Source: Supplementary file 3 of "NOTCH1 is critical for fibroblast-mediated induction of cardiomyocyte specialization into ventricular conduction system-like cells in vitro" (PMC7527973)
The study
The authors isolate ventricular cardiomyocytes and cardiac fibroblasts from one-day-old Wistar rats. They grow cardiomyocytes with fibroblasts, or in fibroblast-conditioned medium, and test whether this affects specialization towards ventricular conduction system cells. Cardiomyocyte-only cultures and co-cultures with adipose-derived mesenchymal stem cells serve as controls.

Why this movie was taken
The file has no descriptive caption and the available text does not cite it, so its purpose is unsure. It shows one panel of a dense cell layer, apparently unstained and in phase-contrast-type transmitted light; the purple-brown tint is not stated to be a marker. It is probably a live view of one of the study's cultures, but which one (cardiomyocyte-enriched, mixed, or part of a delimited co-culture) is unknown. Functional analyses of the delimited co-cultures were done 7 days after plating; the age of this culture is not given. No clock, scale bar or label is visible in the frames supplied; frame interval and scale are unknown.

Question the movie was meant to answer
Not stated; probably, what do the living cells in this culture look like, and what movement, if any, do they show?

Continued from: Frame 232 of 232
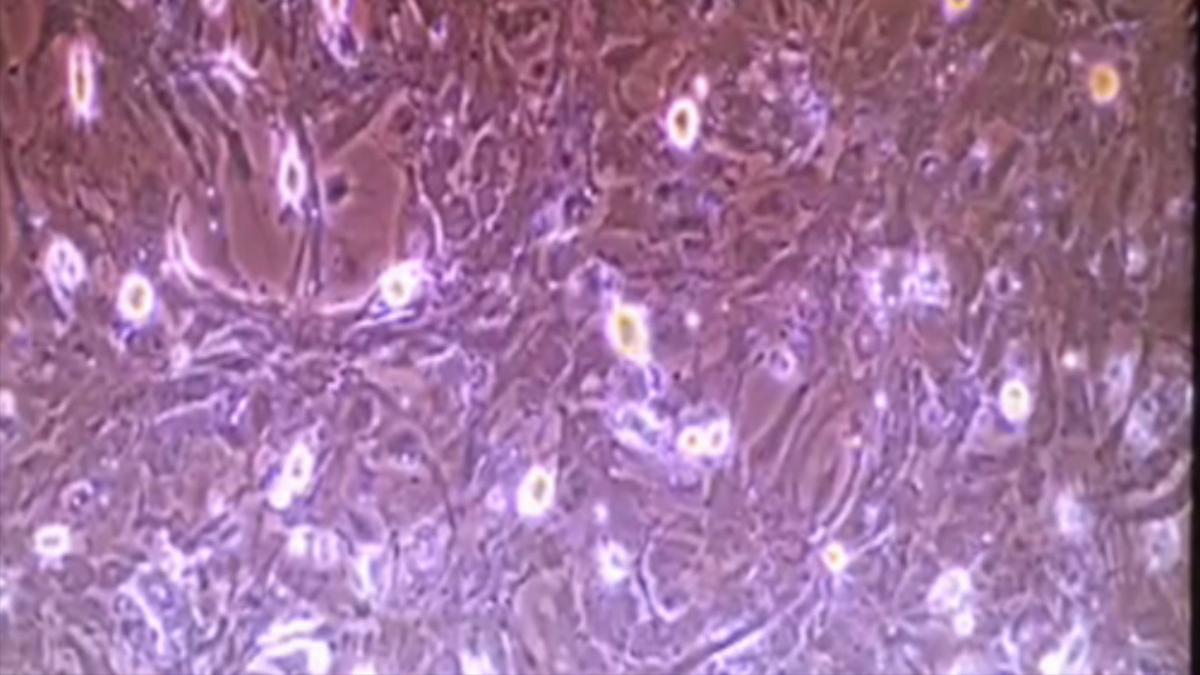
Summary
Ventricular cells from newborn rats spread and adhere into a sheet, and cardiomyocytes among them beat through calcium-triggered actin–myosin shortening. Fibroblasts, which probably share the layer, hold steadier tension and do not twitch. No marker shows which cells are which here.

At frame 1 the layer is already nearly confluent, with broad flat areas, aligned elongated cells, granular clusters and loosely attached round cells. It keeps this organization to frame 232. Throughout, scattered patches make small movements out and back, about 28 cycles in all, one every 8.3 frames. The strongest lie beside the large flat area, below the upper granular cluster, around the paired round cells and beneath the small round cell with converging processes. The movement is only a few percent of a round cell's width and is easily hidden by camera drift. Patches across the field keep constant timing, within about one frame, and some pull in opposite directions. The large flat area, its curved margin and several isolated round cells do not follow the rhythm. The look of the round cells changes abruptly around frame 197, probably through focus. Overall cell spacing ends about 1.6% smaller along both axes, fitting a change of camera distance or tilt. No round cell visibly divides, spreads or detaches. The real duration is unknown, so only frame numbers can be given.

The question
The movie answers the probable question largely. It shows a dense, adherent, heterogeneous living culture, and its main movement is regular, weak, patchy beating in every interval from frame 1 to frame 232. Cardiomyocytes that are excitable and contractile are therefore present, and the shared timing suggests that they are coupled, probably through gap junctions, as in other confluent neonatal cultures that synchronize (PMC5943481). At 25–30 frames per second the rate would be roughly 180–215 beats per minute, but the frame interval is not given. The movie does not identify the culture, separate cardiomyocytes from fibroblasts, show where the beat starts, or test specialization toward the conduction system, which needs markers and electrical recording. Slow migration cannot be excluded.

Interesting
1. The large flat area and its smooth curved margin stay still while granular cells right beside them beat (frames 1–232). Fibroblasts becoming myofibroblasts, with stress fibres and strong adhesions, might form it and absorb the pull; cardiomyocytes that fire without shortening could look the same. Confidence is low to moderate. Staining for α-smooth muscle actin, vimentin and troponin T, with calcium imaging across the margin, would separate these.

2. Thin processes converge on a small round cell in the lower part of the layer, and the tissue just beneath it moves with the beat. It could be a traction focus between contracting cells, or a cell resting by chance on a beating bundle. Confidence is low. Traction-force microscopy, with calcium imaging, could distinguish these.

3. The beat here is weaker in the image than in the study's two companion movies. One, labelled "Cardio", beats about every 8.8 frames with roughly three times the peak displacement; the other, unlabelled, beats about every 16 frames with larger displacement still. Fewer or less contractile cardiomyocytes, more restraint by neighbours, or simply a different magnification and choice of field could explain this. Confidence is low. Matched recordings with a scale and clock, counts of troponin T-positive cells, and conduction-system markers would test it.

